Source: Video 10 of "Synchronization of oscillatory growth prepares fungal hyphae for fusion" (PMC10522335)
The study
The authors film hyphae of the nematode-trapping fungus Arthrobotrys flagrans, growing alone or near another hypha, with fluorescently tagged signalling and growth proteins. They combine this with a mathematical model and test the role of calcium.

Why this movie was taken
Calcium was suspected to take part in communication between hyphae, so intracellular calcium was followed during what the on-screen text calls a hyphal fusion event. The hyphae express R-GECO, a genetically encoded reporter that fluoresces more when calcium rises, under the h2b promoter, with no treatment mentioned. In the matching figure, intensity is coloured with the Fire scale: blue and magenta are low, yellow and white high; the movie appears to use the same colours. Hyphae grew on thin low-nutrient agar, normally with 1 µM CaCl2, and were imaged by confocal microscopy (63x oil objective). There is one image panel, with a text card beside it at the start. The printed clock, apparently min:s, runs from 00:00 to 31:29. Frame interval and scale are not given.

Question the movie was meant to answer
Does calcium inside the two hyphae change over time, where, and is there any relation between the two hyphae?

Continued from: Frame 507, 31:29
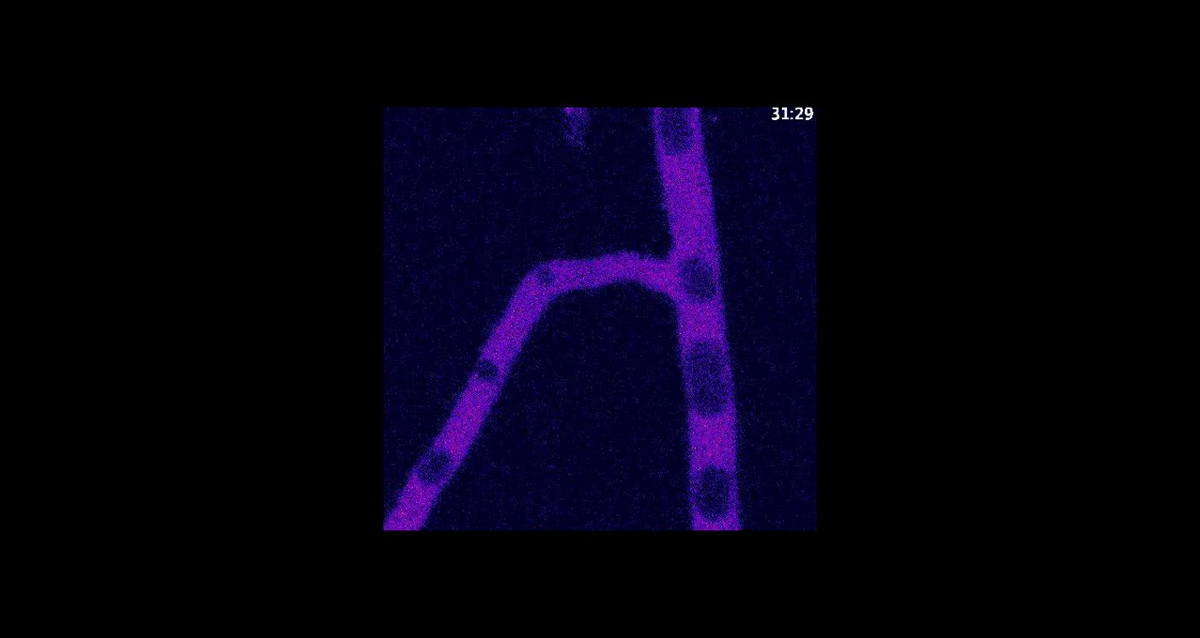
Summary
Two *A. flagrans* hyphae find each other across a gap, build growth sites aimed at each other, and join into one cytoplasm. At 00:00 a bent tip already points at the flank of a wider hypha. From about 03:20 to 04:20 the flank begins to bow opposite the tip; it is clearly swollen by about 06:00 and a bud by 12:08. A bud requires local wall loosening and secretion, so the mature hypha has probably set up a new growth site in response to the tip. Both sites advance, and the tip's late turn toward 20:14 suggests continued sensing. They meet around 22:45 to 23:15, but a seam and a step in R-GECO show separate cytoplasms for six more minutes, while the contact widens, probably as walls adhere and thin. At about 29:20 to 29:35 the arm of the tip hypha starts to brighten, by 29:50 the step is gone, and by 31:29 R-GECO is nearly even across the bridge, most likely because a pore opened. Until the tip's pulses fade near 22:00, calcium rises in the two hyphae in strict alternation.

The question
Yes. Calcium oscillates in both hyphae with a period of about 1 min 46 s and in opposite phase. The tip hypha peaks at 00:30, 02:24, 04:10, 06:04, 07:43, 09:44, 11:25, 13:24, 15:03 and 16:57; the flank and bud peak at 01:31, 03:20, 05:11, 06:57, 08:51, 10:37, 12:23, 14:10, 15:56 and 17:42. Every tip rise falls about midway between two flank rises. The rises are roughly a quarter to a third above trough, and strongest near the facing growth sites. Opposite changes across a gap argue against a shared illumination change and rule out direct calcium flow. The tip's pulses weaken after 16:57 and end near 22:00, before firm contact, while the flank keeps its beat, more weakly, until the pore opens at its 29:28 peak. After that, matched signals probably reflect mixing. A second hyphal pair with R-GECO in this study alternates in the same way, at about 1 min 40 s. There is no calcium-insensitive reference and no perturbation here, so absolute calcium levels, and whether calcium drives the signalling, remain unsettled.

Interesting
1. Calcium pulses in the flank are already strongest opposite the tip at 01:31, before the wall bows there. The tip's signal may position a new polarity site in a mature hypha, with calcium among its first signs. I am fairly sure of the order, less of its cause. Moving the tip with a micromanipulator, or ablating it before 03:00, while imaging calcium and a polarity marker would test this.

2. R-GECO pulses are centred near the growth sites yet reach far along each hypha, falling to a third or less of their size, with no delay visible at one image per 7.6 s. Calcium may enter near the apex and spread, or be released from internal stores. I am fairly sure of the profile, though vacuoles make it uneven; the direction is unresolved. Faster ratiometric imaging, with calcium channels or store release blocked, could settle it.

3. Rounded vacuoles become more prominent in both hyphae, and one sits at the bud's base by 31:29. They may supply turgor, buffer calcium, or simply reflect ageing or light stress. I am sure of the change, unsure of its meaning. Vacuole and calcium markers in fusing and solitary hyphae under equal illumination would separate these.

